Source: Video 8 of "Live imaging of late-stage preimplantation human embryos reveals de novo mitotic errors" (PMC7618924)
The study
The authors electroporate donated human blastocysts with H2B-mCherry mRNA to label nuclear DNA, film them by light-sheet microscopy, and segment and track nuclei with a semi-automated deep-learning pipeline corrected by hand.

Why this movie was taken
To follow individual labelled nuclei from early to late blastocyst. Labelling is mosaic, so not every cell is visible. Top left: H2B-mCherry (white), 2D projection. Bottom left: segmented nuclei; each colour is a track identity kept over time, not a cell type. Middle: number of detected nuclei against time. Right: lineage tree, drawn as the movie runs; key: blue, trophectoderm (TE, outer cells); red, inner cell; asterisk, apoptosis. One image every 15 min; the plot runs to about 1,500 min. The scale bar has no printed length (30 µm in the related figure).

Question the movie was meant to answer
Where are labelled cells and their descendants positioned over time, and how does the number of labelled nuclei change?

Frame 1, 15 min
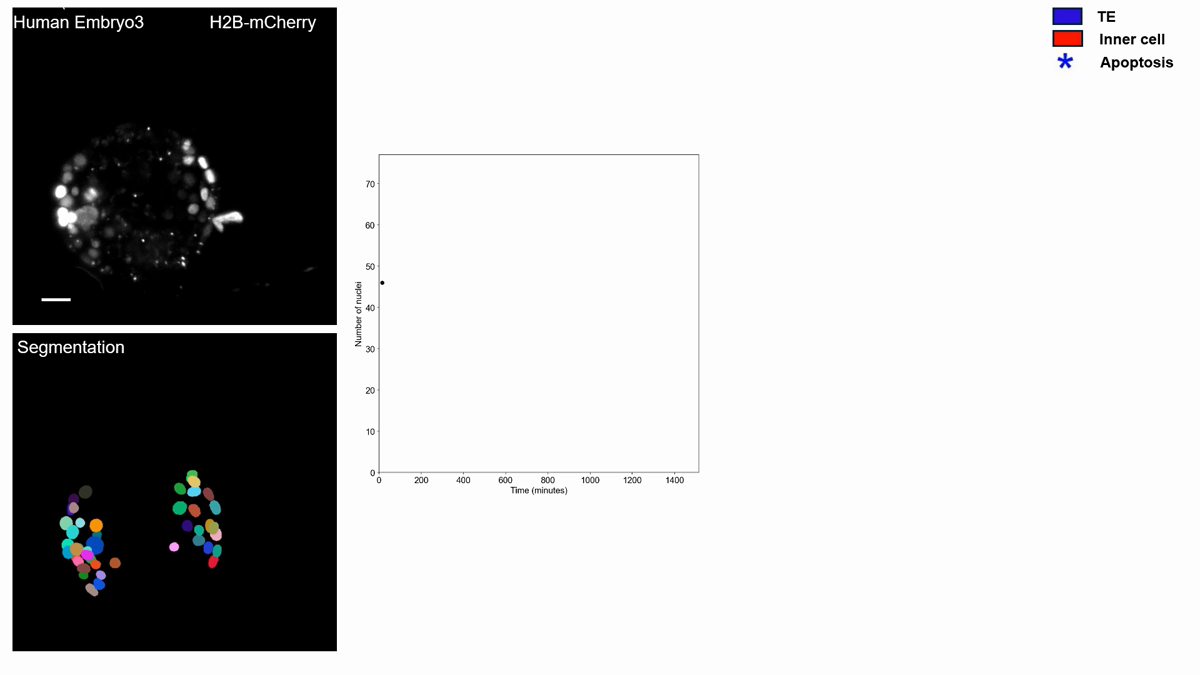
The human blastocyst is a hollow ball of cells. Trophectoderm (TE), the outer epithelium that will contribute to the placenta, seals its junctions and pumps ions inward, so water follows and fills the cavity. Inner cells gather at one pole and give rise to the epiblast and hypoblast. Here, cells that took up the mRNA make H2B-mCherry, which joins their chromatin and lets each nucleus be followed through division, death or a move between outer and inner positions.

At the start the embryo already has a rounded outline and a dim interior, consistent with an expanded cavity, though a projection cannot prove it. The pipeline detects 46 nuclei, a count of labelled cells rather than of the whole embryo. They sit in two groups on opposite sides, probably because electroporation loads cells facing the electrodes best; brightness differs widely among them, as expected from uneven uptake. Some nuclei at the rim are flattened along it, as in stretched TE, while rounder ones lie deeper in projection and could be inner cells or TE seen face-on. The small bright specks, left unsegmented, may be nuclear fragments or aggregated reporter. A bright, elongated body projecting beyond the rim is also untracked; extruded material or early herniation is possible. No lineage is drawn yet, so fates remain open.

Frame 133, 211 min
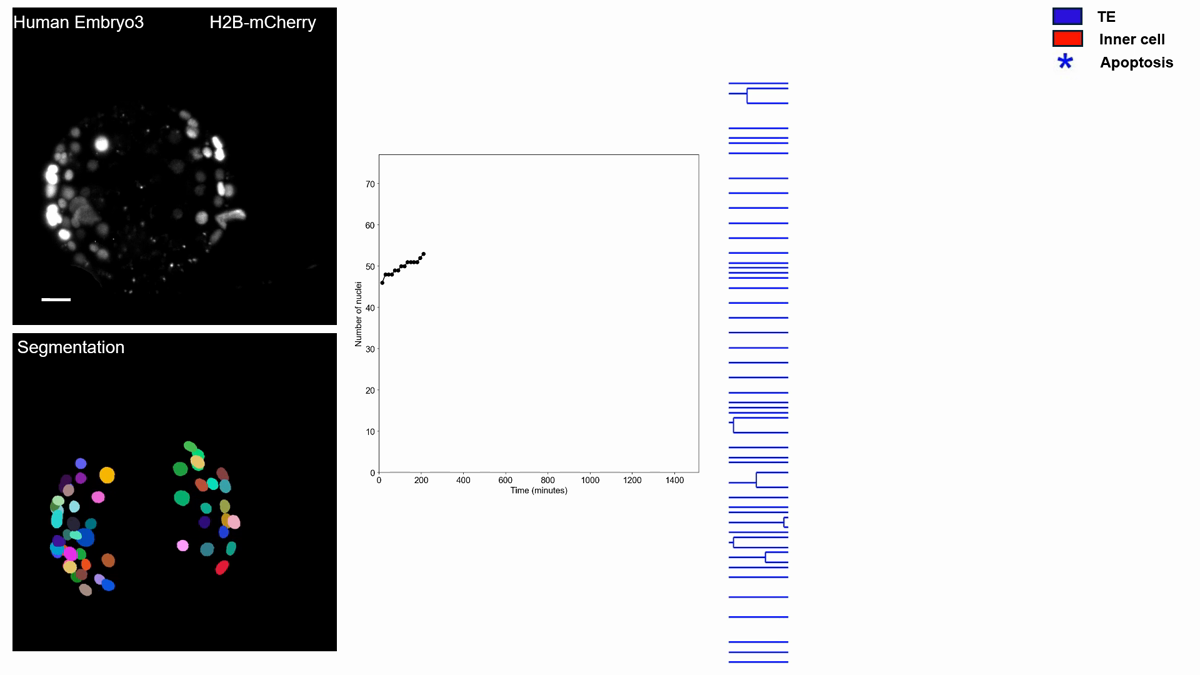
The blastocyst is expanding while its labelled TE proliferates. Labelled nuclei spread steadily until they span about 17% more width and 22% more height, and nuclei at the rim move outward and apart, as expected if TE keeps pumping ions inward and water follows faster than it leaks out. Cell division probably helps the stretching epithelium cover the growing cavity.

Labelled nuclei rise from 46 to 53, two of them at 30 min and the rest in single steps around a short plateau, so the divisions are asynchronous. At least six forks are visible, with no apoptosis marked. Every lineage drawn is TE, so the deeper-looking round nuclei are best read as TE seen face-on; labelled inner cells are not evident.

One very bright cell enters mitosis at the start: its chromatin forms a compact bar at 30 min, as in metaphase, and the tree forks it then. A single very bright nucleus moves away from its neighbours over the next hour, so its early travel follows a division. Its drawn sister is far dimmer, although daughters should inherit similar H2B-mCherry, so the pairing is doubtful; a mitosis that ended without splitting is also possible.

The elongated body stays put as the rim advances toward it, making my earlier herniation idea less likely than extruded material.

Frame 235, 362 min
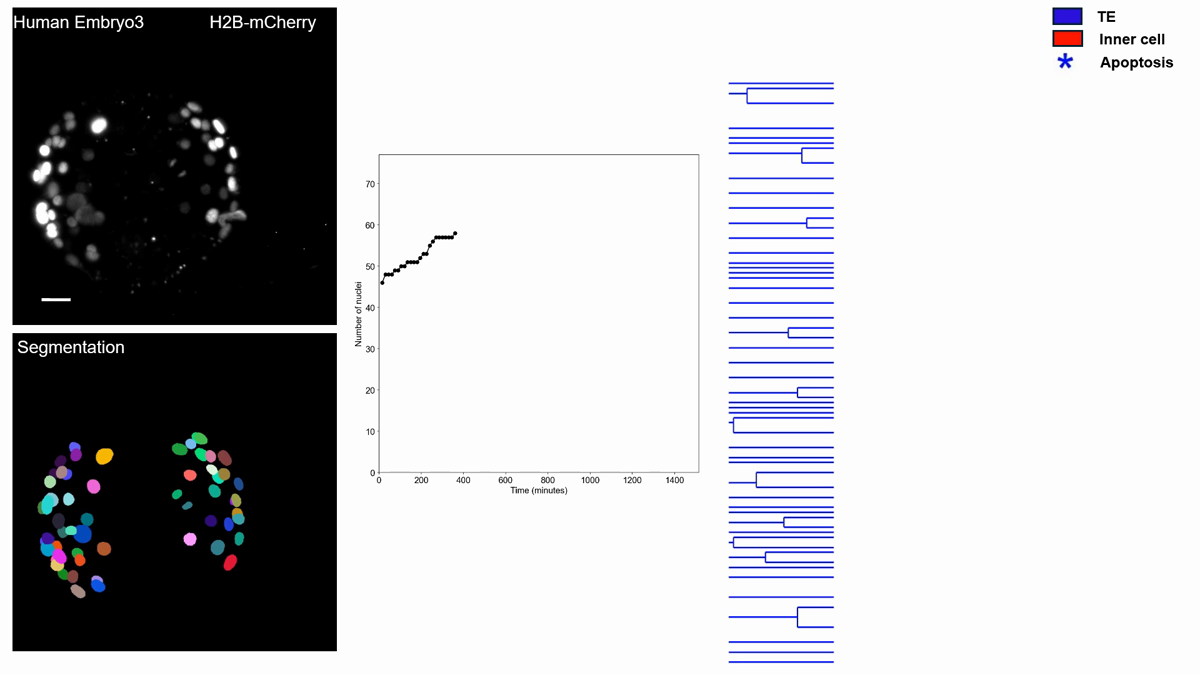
The TE keeps dividing as the cavity enlarges. Four further divisions fall between about 230 and 275 min, taking the count from 53 to 57. The count then holds for over an hour before reaching 58. This bunching may be chance or loosely matched cell cycles. Each step adds one nucleus, none is marked apoptotic, and every lineage remains TE, so proliferation accounts for the rise.

The last division is directly visible. A faint nucleus lying face-on within the less crowded group condenses into a compact, ragged body at 337 min, and by 362 min is two small, separate daughters. Condensation concentrates its H2B-mCherry, probably why this dim cell briefly stands out.

The outline widens by roughly another 10% without collapse, suggesting the TE seal holds as fluid accumulates. The very bright nucleus now moves outward at much the same pace as its neighbours, so expansion alone can explain its recent motion. The rim has advanced around the nearly stationary elongated body, further supporting extruded material.

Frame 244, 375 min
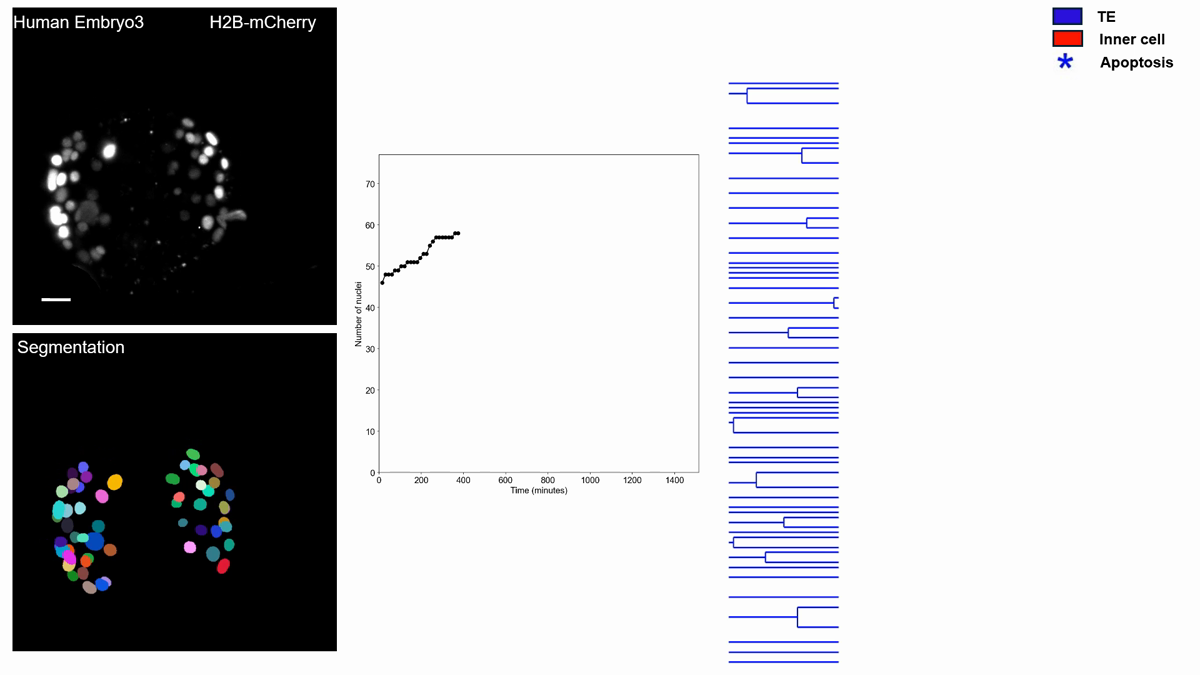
The blastocyst has partly collapsed. Within roughly one imaging interval, labelled TE nuclei on opposite sides move toward each other and the outline narrows by about 13%, undoing much of a gain that took hours. Whole-embryo drift cannot explain opposing movements. If depth shrank similarly, about a third of the volume was lost, far too fast for ion pumping simply to slow. More likely, fluid escaped through a brief breach in the TE seal, and the stretched epithelium recoiled. In other blastocysts, rising cavity pressure and weakened junctions around dividing cells can trigger such leaks; the recent mitosis makes that possible here, but not shown.

The count stays at 58 with no apoptosis marked, so the embryo is losing volume rather than labelled cells. The latest division is now drawn with two TE daughters. The very bright nucleus is carried inward with its neighbours, while the elongated body barely moves as the rim retreats, again favouring extruded material, perhaps held outside the TE.

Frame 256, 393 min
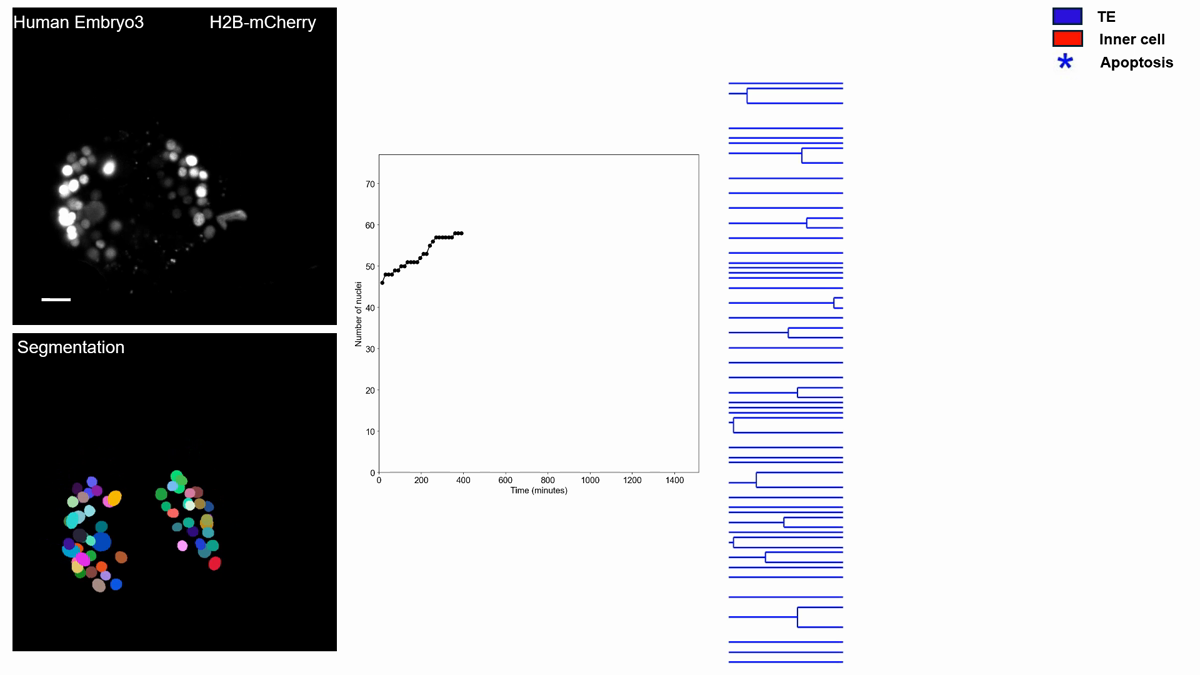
The blastocyst is still collapsing, so whatever opened in the TE seal has probably not yet closed. Labelled TE nuclei move inward from both sides and from the top, narrowing the outline by roughly another 15%. If depth follows, more than half of the volume present before the collapse is now gone.

Several rim nuclei that were elongated along the surface now look rounder and lie closer together. This suggests that stretch in the epithelium was flattening them and has been released as the cells shorten and thicken. Elastic recoil is enough to explain that, although actomyosin contraction may help.

The count holds at 58, with no new fork or apoptosis marked, so the TE cells survive and crowd into a smaller shell. The elongated body and several peripheral specks stay put as the TE pulls away, leaving a clear gap beside the body. That strengthens the reading of extruded material outside the embryo, probably held by the zona pellucida, which is unlabelled here.

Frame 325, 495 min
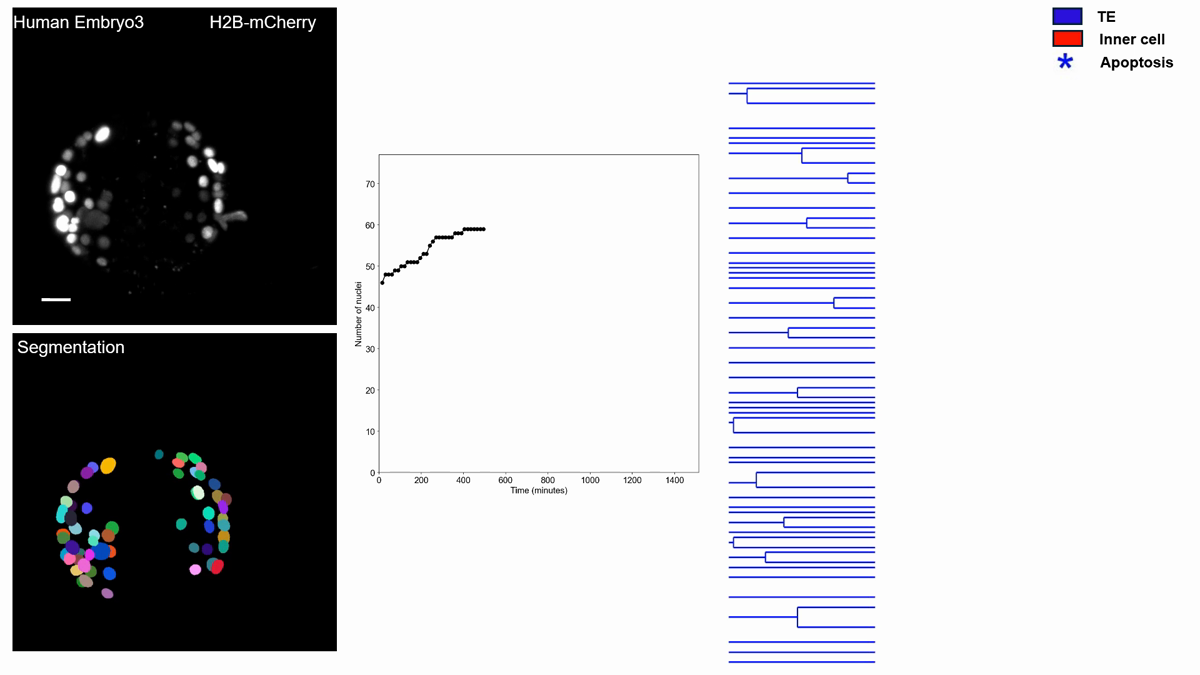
The blastocyst first rolls abruptly, then refills. Between 390 and 405 min, within one imaging interval, labelled TE nuclei that overlap in projection move in opposite directions: several face-on nuclei sink while others climb to the upper rim, yet the span keeps its width and gains little height. That is the near and far walls turning together, not a shell spreading outward. The elongated body does not turn with them, so the slack embryo probably slipped within its zona.

Expansion follows from about 420 min, which implies that the TE seal has closed and that pumped ions and water are again being retained. Height increases first and width only after about 450 min, leaving the labelled span about 10% wider and 20% taller than at its most collapsed. Rim nuclei spread apart and several lie flatter along the surface again, fitting renewed stretch and a mostly elastic response.

The count rises from 58 to 59 at 405 min, matching one new TE fork, then stays flat. A TE cell therefore divides around the turnaround, and no labelled cell is marked apoptotic, so the collapse was survivable. The rim returns to the nearly stationary elongated body and partly overlaps it in projection, as expected if that body lies outside the TE.

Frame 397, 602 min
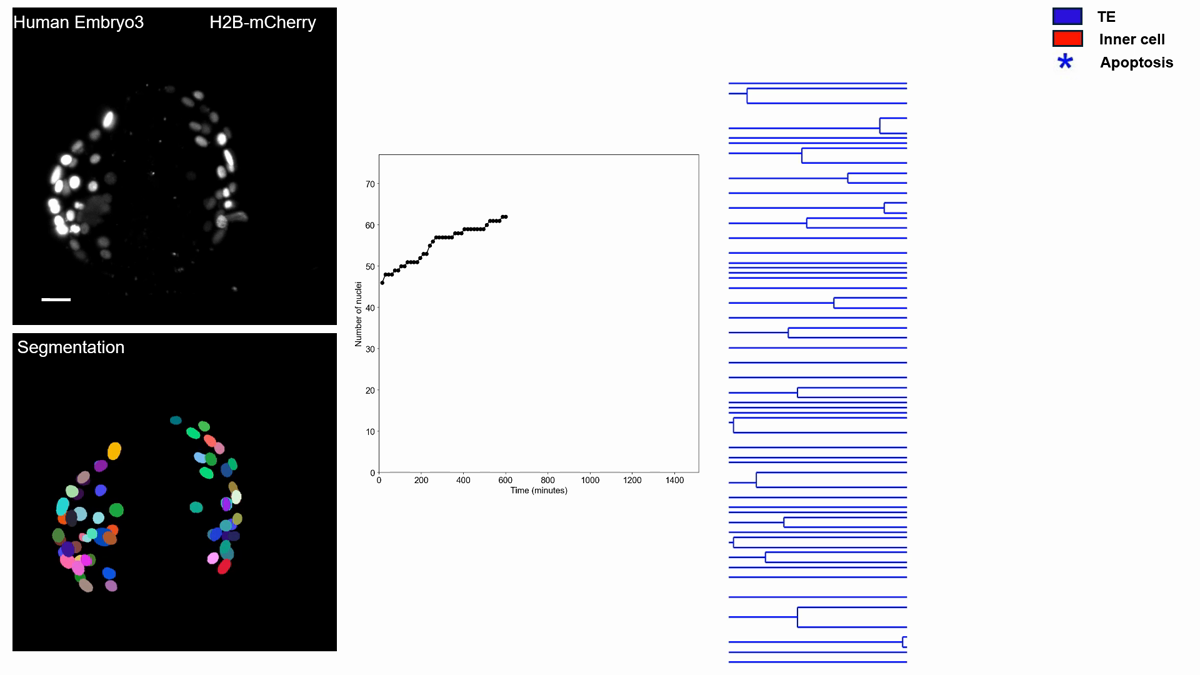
The blastocyst keeps refilling, but its shell now expands unevenly. Labelled TE nuclei at the upper end of the less crowded group travel steadily upward and spread along a lengthening arc, while the lower rim hardly moves. Labelled nuclei gain nearly 20% in height but under 10% in width, and nearly all the widening is over by 525 min. A more compliant stretch of TE or uneven confinement by the zona could explain this.

Some rim nuclei also lie flatter, fitting renewed stretch without another collapse. Several face-on nuclei shift toward the less crowded side, and one passes a rim neighbour in projection to reach the edge. Since similar shifts occur in both groups, a slight further roll of the embryo probably contributes to the shape change, so these need not be cells migrating or changing layer.

Three new TE forks take the count from 59 to 62, two close together at about 510 and 525 min and one near 585 min. No apoptosis is marked, so proliferation has resumed after the collapse.

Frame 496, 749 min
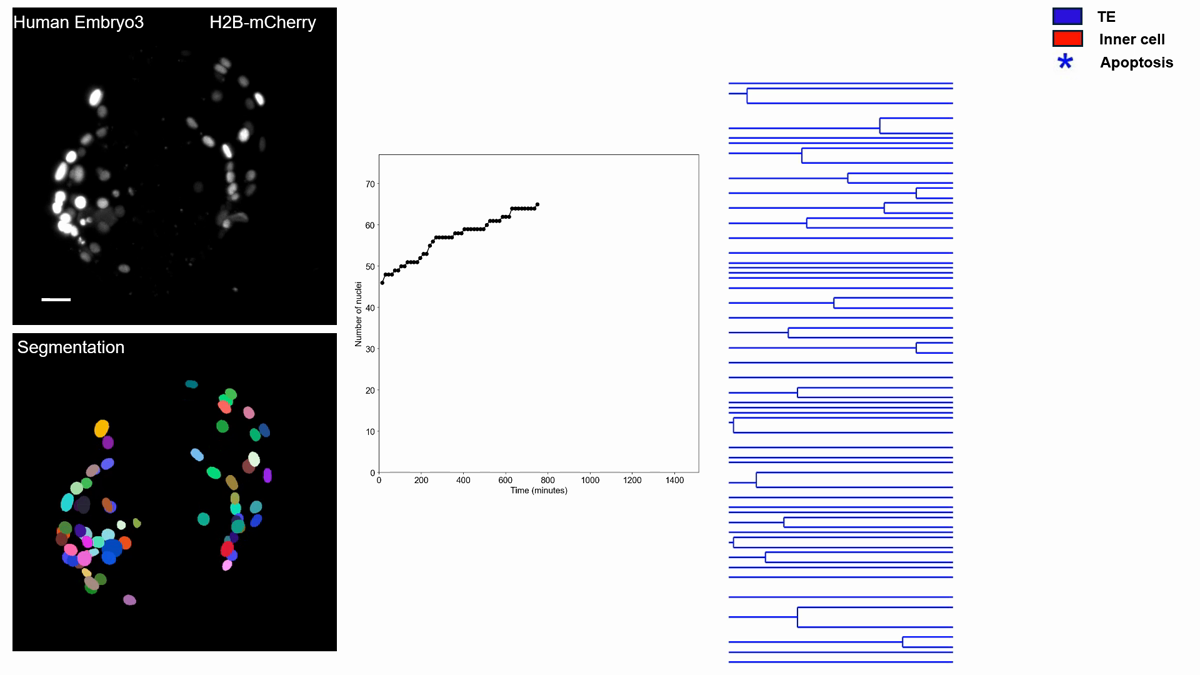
The blastocyst keeps expanding, and its TE shell is now yielding much more at one end. After modest change until about 700 min, labelled TE nuclei at the upper end of the less crowded group move rapidly up and outward, while the very bright nucleus also rises and the lowest one moves down. These opposing movements mean real enlargement, roughly 15% wider and 25% taller, although continued roll may shift face-on nuclei toward the edge. The crowded rim stays bunched, and the rim near the elongated body barely spreads. Fluid pressure is probably stretching a more compliant or less confined region; local thinning or early herniation of the unlabelled zona is possible but not shown.

Two TE forks near 630 min raise the count from 62 to 64. A face-on nucleus in the crowded group then shrinks by 723 min, consistent with mitotic condensation, and gives way to two small, adjacent nuclei at 749 min as the count reaches 65; its fork is not yet drawn. No apoptosis or inner cell is marked.

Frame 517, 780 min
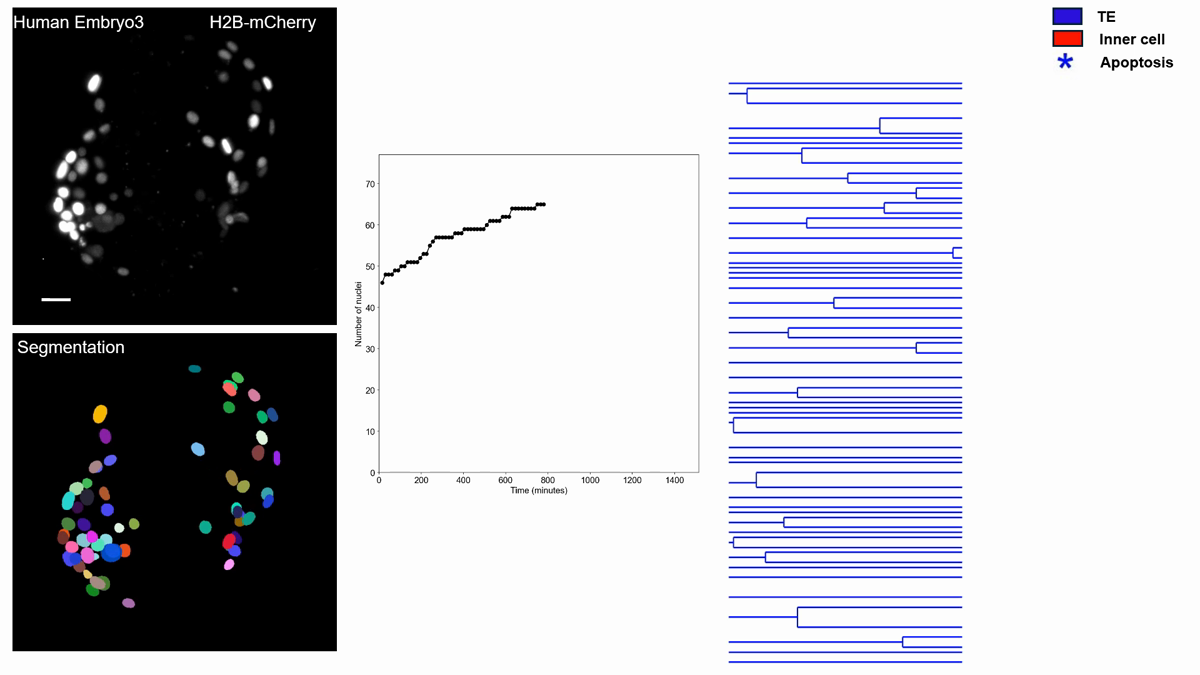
The blastocyst is still filling, and its extra volume continues to push out the same upper, less crowded TE rather than the whole shell evenly. Labelled nuclei along that arc, and the very bright nucleus across the cavity, rise in steady steps. The crowded group and the rim beside the elongated body barely move, and the lowest nucleus shifts slightly down. Labelled nuclei gain roughly 8% in height and 4% in width in half an hour, with no sign of collapse, so the TE seal is probably holding against the fluid load.

The shell now has a slight waist. The rim bends inward between the very bright nucleus and the crowded group, separating an upper bulge from a rounder lower part that scarcely grows. This shape favours partial herniation through a weak or open place in the zona. In mouse, blastocysts hatching through a narrow opening take a figure-of-eight form (PMC5383253). The zona is unlabelled, so uneven TE compliance remains possible.

The pair of small nuclei seen at 749 min is now confirmed as TE daughters by a new fork. They stay close together, and the count holds at 65, with no apoptosis marked. One face-on TE nucleus lacks a mask at 780 min but remains visible by its H2B-mCherry, so this is a segmentation gap, not cell loss.

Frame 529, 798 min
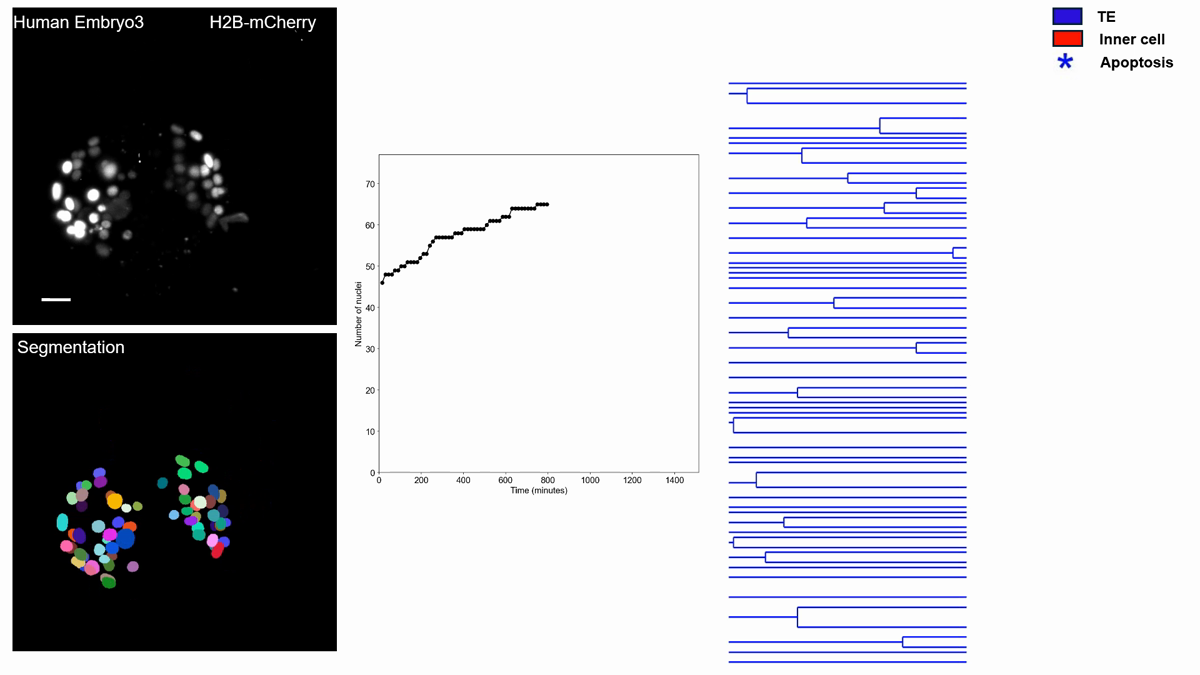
The blastocyst has collapsed again, and more severely than before, so the TE seal that seemed to be holding at 780 min has failed. Within about one imaging interval the labelled nuclei span roughly 45% less height and 20% less width. If depth shrank like width, about two-thirds of the volume was lost, far too fast for slowed pumping. Cavity fluid probably escaped through a breach, whose site cannot be seen.

The upper TE that had stretched most recoils furthest: its nuclei and the very bright one drop sharply, while the crowded outer rim hardly moves. Some nuclei that lay flat at the less crowded rim now appear face-on and deeper in projection, so the slack wall has probably folded or tilted; this need not mean inward migration.

The count stays at 65, with no new fork or apoptosis marked, so labelled cells crowd together rather than disappear. The elongated body remains in place and is left exposed beyond the retreating TE, as in the first collapse.

